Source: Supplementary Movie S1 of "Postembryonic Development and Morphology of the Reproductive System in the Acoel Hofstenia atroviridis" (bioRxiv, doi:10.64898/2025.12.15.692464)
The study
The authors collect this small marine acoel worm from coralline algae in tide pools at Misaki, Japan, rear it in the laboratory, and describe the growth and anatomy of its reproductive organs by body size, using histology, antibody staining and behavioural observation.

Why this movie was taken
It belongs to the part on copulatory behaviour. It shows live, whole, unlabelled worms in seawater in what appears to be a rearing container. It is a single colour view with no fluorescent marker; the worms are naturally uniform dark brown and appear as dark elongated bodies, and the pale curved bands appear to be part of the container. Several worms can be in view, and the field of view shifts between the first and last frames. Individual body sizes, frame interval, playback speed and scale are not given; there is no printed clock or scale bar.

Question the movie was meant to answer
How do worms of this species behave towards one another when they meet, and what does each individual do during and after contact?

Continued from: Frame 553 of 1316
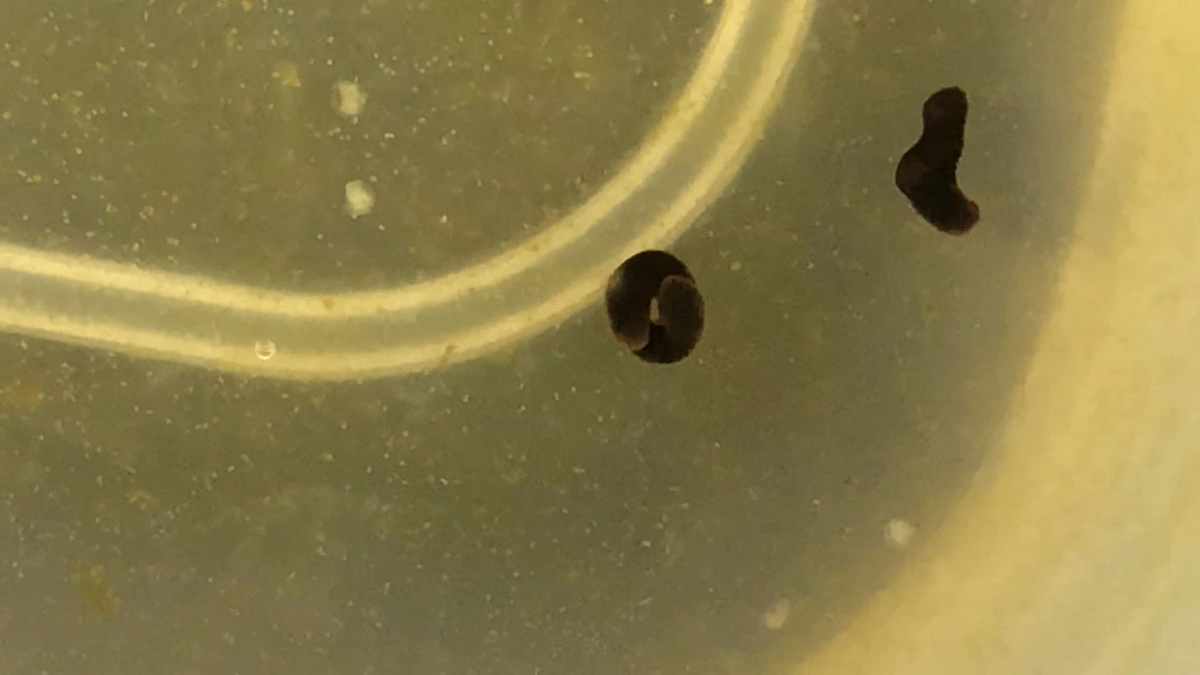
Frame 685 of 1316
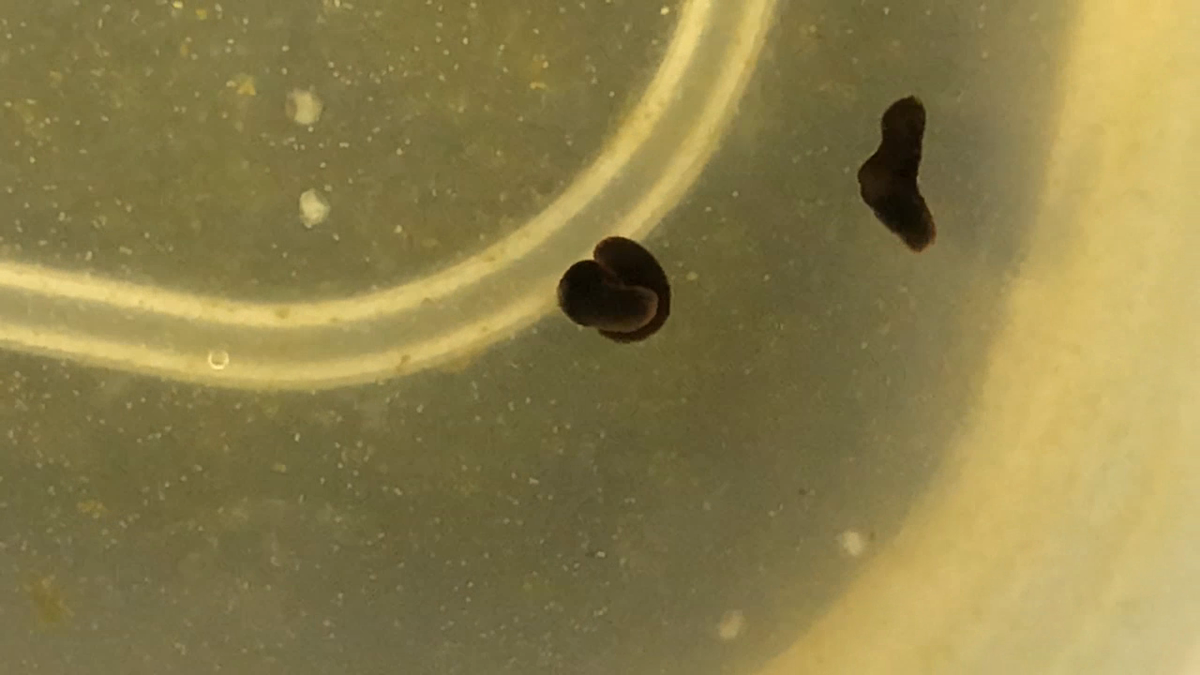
The worms keep circling head-first in the same direction, through a little under two-thirds of a turn, while their centre barely travels. The turn is quicker early, slows, then resumes; ciliary propulsion bent into a circle by inner-flank muscle still explains it.

The ring closes early as one worm's front slides across its partner and covers the central slit. This supports the slit having been open dish floor rather than secreted material. The embrace also becomes less symmetrical: one pale-edged head lies on top of the partner's curved body, while the partner's head ends up exposed beside the notch between them. The upper head gains on the other around the circle by roughly a sixth of a turn, so contact is sliding rather than locked at one point.

Sliding does not decide between mating and probing. In the related Hofstenia miamia the penis carries a bundle of needles and sperm is injected through the partner's skin [PMC13004597]. If this species does the same, a brief stab at almost any hidden point of contact could suffice, and no long genital lock is needed. No stab or sperm transfer is visible. The isolated worm stays put and partly straightens its bent end.

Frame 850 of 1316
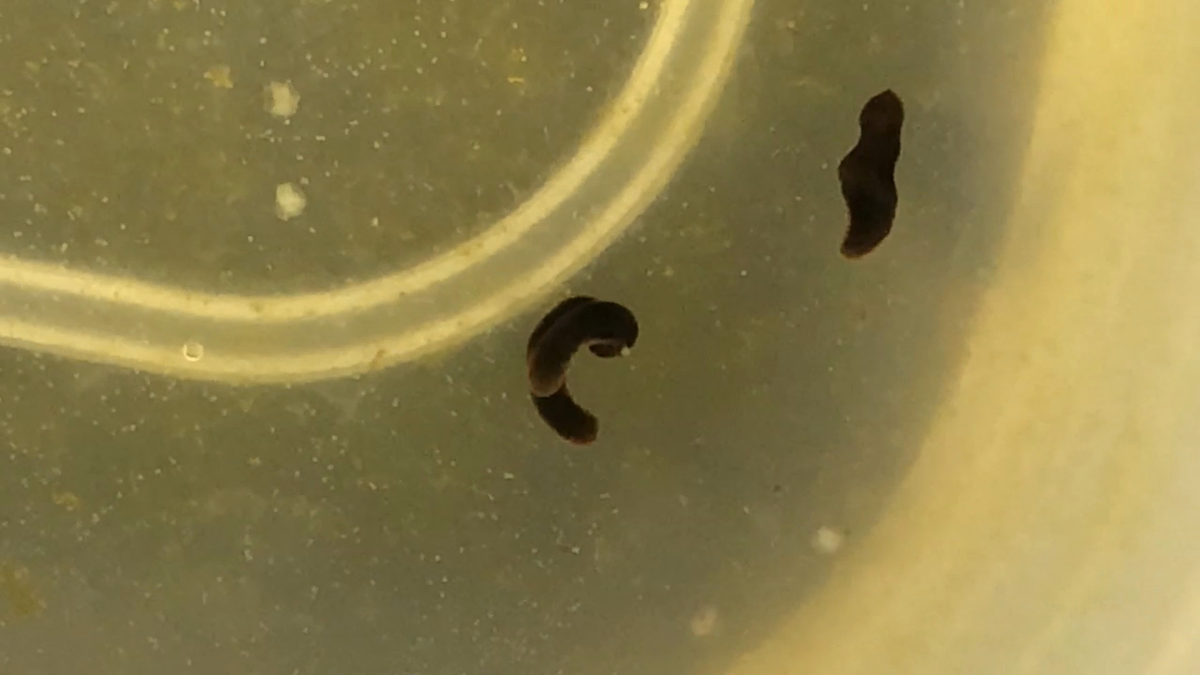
The reciprocal embrace breaks and returns to one-sided following. The disc first reopens into a ring, with each pale-edged head leading the same circular glide for more than another quarter turn. The worm that led at the start then stops following the curve, and its head slides off its partner's rear and out of the ring as its front straightens and lengthens. Inner-flank longitudinal muscle probably relaxes while circular muscle extends the body and cilia pull it forward. The exit is gradual, suggesting disengagement rather than escape.

The partner stays curled, folds its front across the departing worm's body and slides forward along it; the departing worm then curves its front again, which could begin another coil. The bodies slide freely, so they are not locked together by now.

As the departing head slides off, it uncovers a white speck on the partner's tail, just where that head had lain. The speck is whiter than the dish floor showing through the ring and rides with the tail, and no such speck showed there before the coil. It could be mucus, debris or spilled sperm; in H. miamia a failed insemination left a sperm packet outside the partner [PMC13004597]. Its nature cannot be told here, and no transfer is seen.

The isolated worm flexes in place.

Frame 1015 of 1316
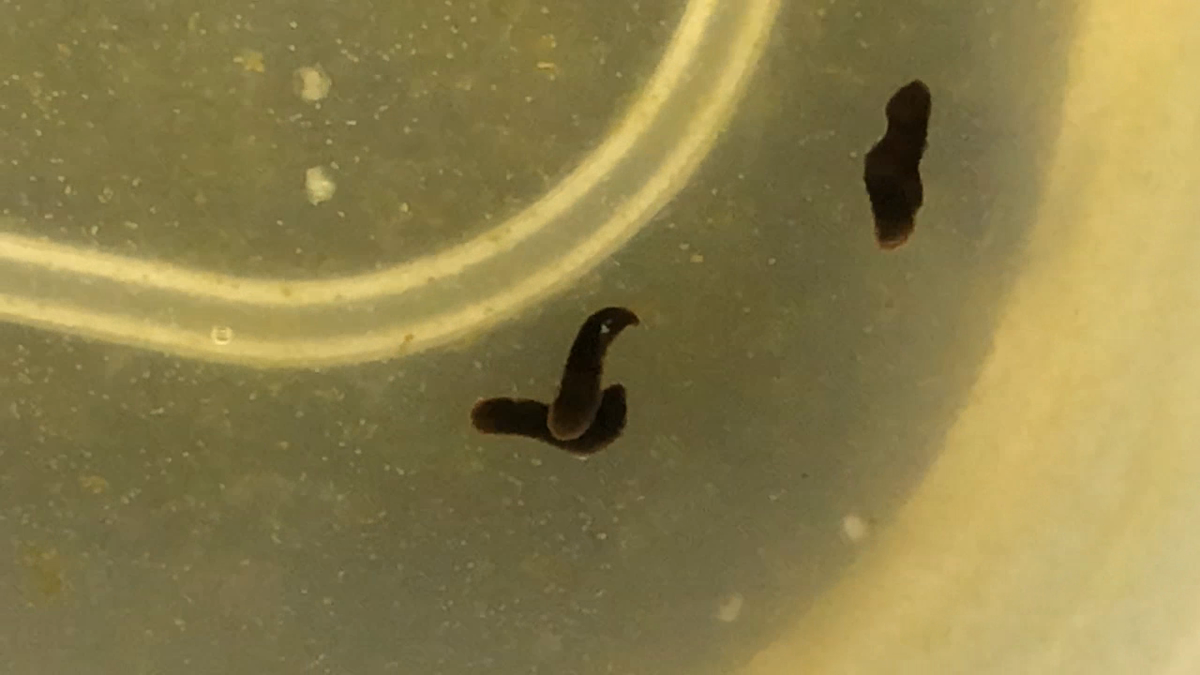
The two worms do not separate cleanly: the departing worm draws nearly its whole body from beneath its partner, then turns back and re-engages. It first straightens and lengthens until only its tapered rear lies under the partner's head, then bends its front sharply, slides under that head and emerges on the far side. One-sided longitudinal contraction probably makes this turn while cilia keep it gliding. The return weakens the idea of final disengagement and argues against escape from a damaging attack.

The partner stays hooked at first, then opens its arch and advances more slowly, its head shifting contact from the other worm's rear to farther forward along its body. That is one-sided contact rather than a renewed mutual coil, consistent with a repeated mating attempt or continued probing. No insertion or sperm transfer is visible.

The pale speck keeps its place near the partner's tail as it uncurls, so it is probably stuck to or part of the body surface; its nature remains unknown. The isolated worm barely flexes.

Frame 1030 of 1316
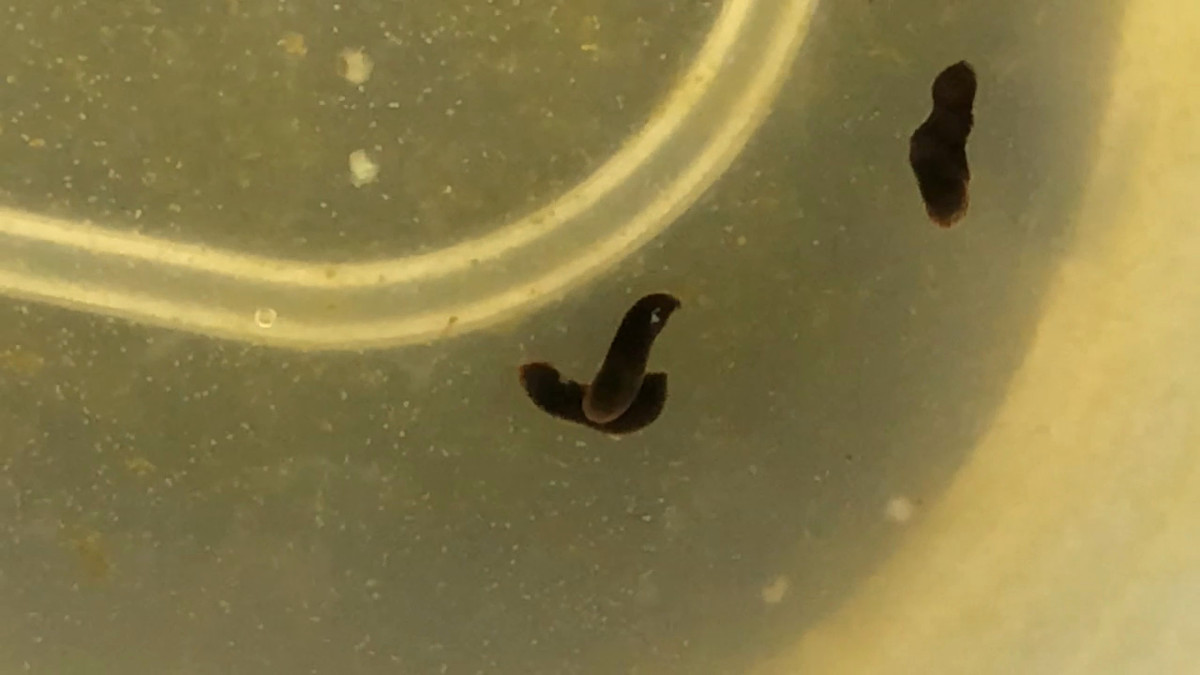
The re-engaged worm begins to curl around its partner again rather than continuing to pass beneath. With field drift discounted, its blunt, pale-edged end, presumably the head, swings toward the partner's flank, slowly at first and more clearly later, while its other end moves little. Its body therefore deepens from a shallow bend into a U that cradles the partner's head. One-sided longitudinal contraction probably produces this bend, perhaps triggered by touch, with little net gliding.

The partner keeps its head across the middle of that U, shifting it only slightly, and continues to unhook its tail end as muscle along the inner side probably relaxes. Curling by only one worm could begin another reciprocal embrace, but the curling head has not reached the partner's body; simple turning or exploration would look alike so far. Neither worm withdraws, and no insertion or sperm transfer is visible. The isolated worm only flexes slightly in place.

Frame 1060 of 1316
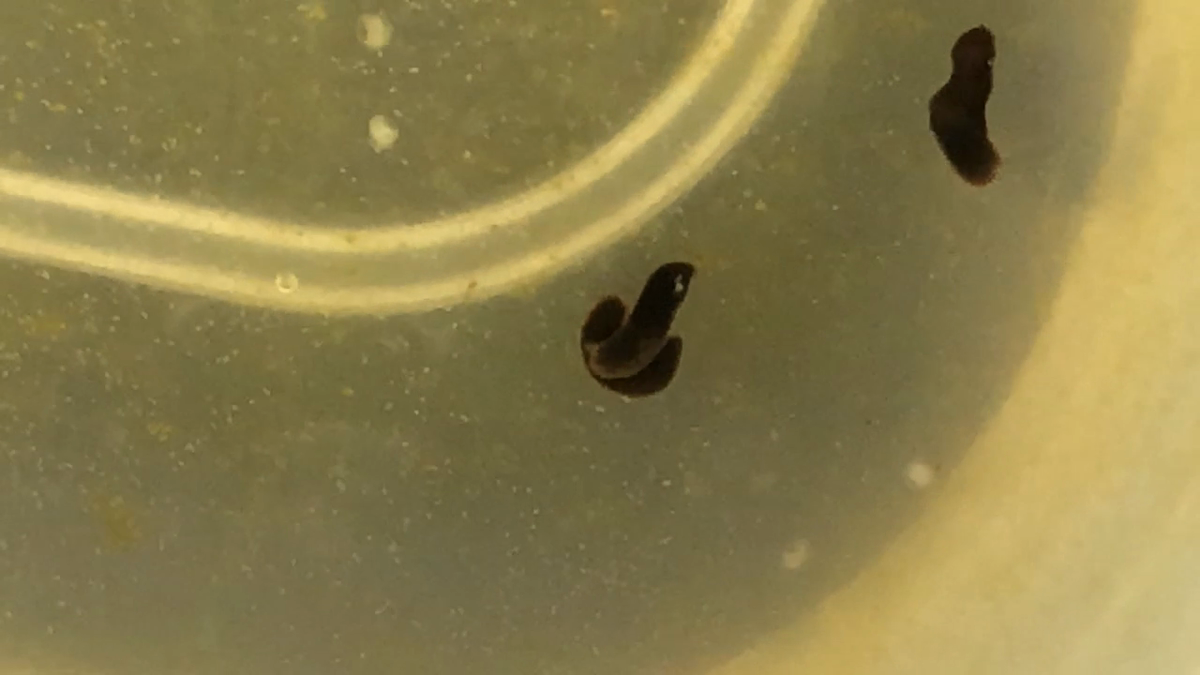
The two worms move back toward mutual coiling, with both front ends now bending toward each other's bodies. The lower worm keeps curling: its blunt head swings through the interval until it lies close against the partner's flank, though a notch remains and firm contact is not certain. Its opposite end hardly moves once field drift is discounted, so continued one-sided longitudinal contraction, rather than gliding, probably closes the U.

The partner then responds. Its front, lying over the middle of the U, bends along the other worm's curve toward that worm's front half, while its tail stays nearly still. The later timing suggests it may be reacting to touch. This supports renewed reciprocal engagement over simple turning by one animal, and neither withdraws, but mutual probing would look similar. No insertion or sperm transfer is visible.

The speck remains near the partner's tail, as expected if it is stuck to or part of the surface. The isolated worm only flexes one end slightly.

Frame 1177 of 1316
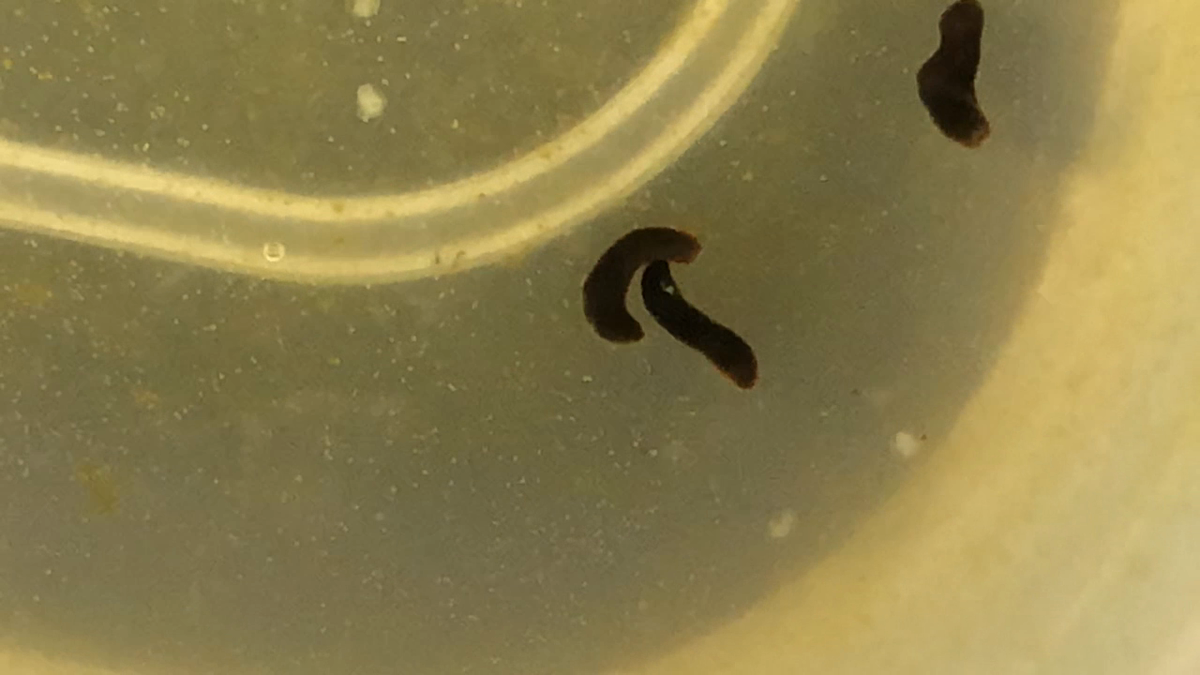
The renewed coil does not close. It unwinds into one-sided following, with roles reversed from the earlier exit: the speck-bearing partner now leaves and the other worm pursues. The partner first slides its head farther across the other's curve, then sweeps it around and out, passing through a C before straightening and lengthening. Meanwhile the U-shaped worm opens and extends its pale-tipped head forward along the partner, as expected when inner-flank longitudinal muscle relaxes and cilia pull the front ahead.

Their overlap ends and a narrow gap opens, with no visible link between the bodies, which argues against continuing attachment by then. The pursuer then hooks its head over toward the partner's tail and reaches it as the partner glides off. That directed turn suggests touch or chemical tracking, in courtship or probing. My earlier reading of renewed reciprocal engagement was at most a brief attempt; no sperm transfer is visible. The speck stays on the partner's tail, and the isolated worm remains in place.

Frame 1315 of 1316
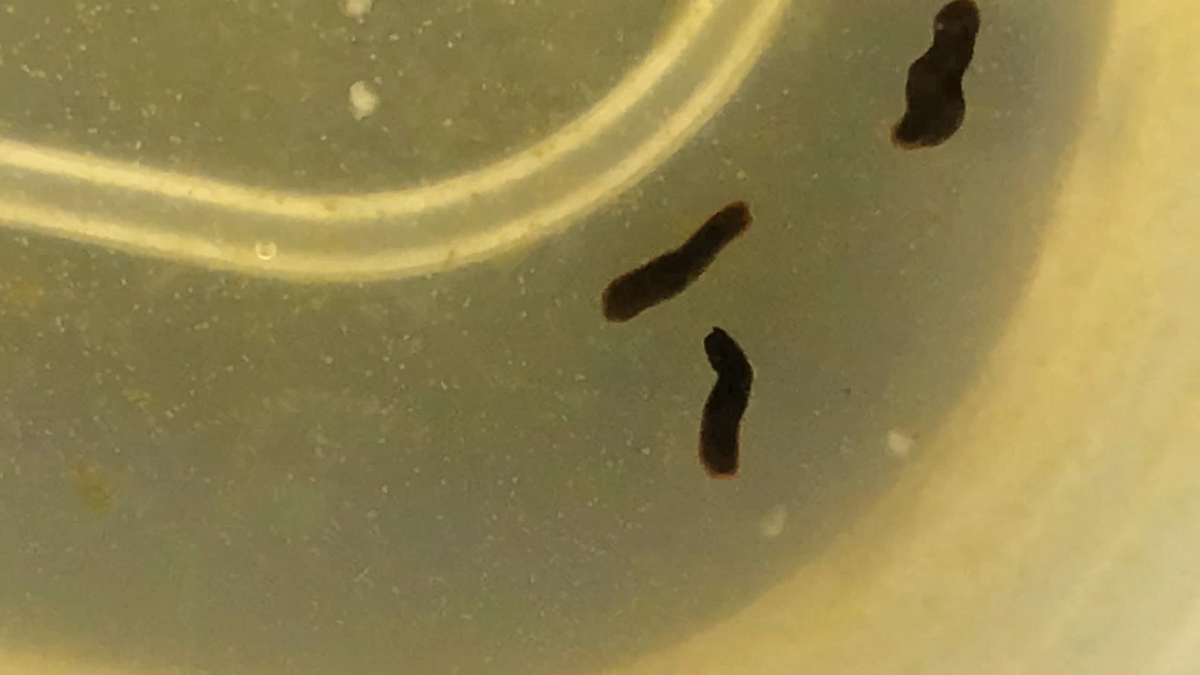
The two worms disengage, and the movie ends with their presumed heads pointing away from each other. The partner draws its tail from beneath the other worm's arch, opening a clear gap, then mainly bends its front aside and partly straightens, with little further travel of its tail. The would-be pursuer straightens past that tail, which weakens my reading of directed tracking: its head reached the tail but did not follow it.

The pursuer then shortens, curls its head briefly toward the partner, and its front end turns pale and shows a dark pit in a pale rim. The pit closes from view as the front swings away and the worm lengthens again. The pit moves with the head, so it is part of the animal. It is probably the mouth, opened or tilted into view as the front muscles contract; in H. miamia the male opening lies just behind the mouth [PMC13004597], so that cannot be excluded. This could be a late probe, an abortive bite or strike, or simply gaping after contact, and it touches nothing.

The parting without recoil fits the end of a mating bout or of mutual probing. No bridge, insertion or sperm transfer is visible, so success cannot be judged. The tail speck shifts to the body's edge and then out of sight, so it may be hidden rather than lost. The isolated worm flexes in place, never having joined the pair.

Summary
Hofstenia atroviridis moves with a ciliated epidermis over a muscular body wall. From work on acoels, cilia drive gliding, while circular and longitudinal muscle lengthen, shorten and bend the body under nervous control. In this genus the male organ lies near the mouth, so mating requires bringing the front against a partner. In the related H. miamia the penis carries needles and injects sperm through the skin [PMC13004597].

No clock is given, so times are frame numbers. Two worms overlap at frame 1. One emerges and the other follows, its presumed head along the leader's rear (139–175). By 304 the leader has curled back and each head lies against the other's body. They tighten into a disc by 349, then circle together, head-first, alternately compacting and opening into a ring, until about 750. The original leader then glides out (by 850), uncovering a white speck on its partner's tail. It turns back under its partner by 1015, and both bend toward each other by 1060, but this coil unwinds by 1177. Near the end one worm curls its paled front and shows a pit in it (about 1255–1276). The worms are apart at 1315. A third worm only flexes in place.

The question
The movie answers this partly. It clearly shows how this pair behaves: one worm follows (139–175), both coil reciprocally (304–349), they circle with each head over the partner's hind region (349 to about 750), one leaves and re-engages (850–1060), and they part (1177–1315). Both take active roles, and who follows whom changes. Neither visibly recoils, which makes a damaging attack unlikely.

The authors' caption reads this as reciprocal mating: exploratory probing, then a mating ring and mutual copulation between similar-sized worms. The reciprocal posture fits that. Still, the frames alone do not show insertion or sperm transfer, because the contact surfaces are hidden, and they cannot mark when probing becomes copulation. If sperm is injected through the skin, the sliding of the bodies is no argument against mating. The first encounter is not shown. A ring also forms in the paper's second movie, so the posture is not peculiar to this pair, but two films cannot establish typical behaviour.

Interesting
First, the coiled pair keeps rotating the same way through nearly two full turns (349 to about 750). The ring in the second movie also turns, by about one turn. This could be courtship that brings each front to the partner's hind body, or simply two gliding worms trapped in a curl. I am confident of the rotation, unsure of its function. Filming many pairs from below, mature and immature, and checking afterwards for transferred sperm would separate these.

Second, the white speck appears on one worm's tail just where its partner's head had lain (about 766–775) and rides there until it passes to the body's edge and out of sight (about 1216). It was not seen there before the coil. It could be mucus, debris or spilled sperm; a sperm packet left outside the partner is known from a failed insemination in H. miamia [PMC13004597]. That it travels with the tail is fairly certain; its nature is unknown. Sampling such specks for sperm would tell.

Third, after contact ends, one worm's front pales and shows a rimmed dark pit (about 1255–1276). It is probably the mouth, though the nearby male opening is not excluded. Whether it is a late strike, gaping or just a twist of the head is a guess. Close-up filming of the underside of the head during and after pairing would identify the opening.

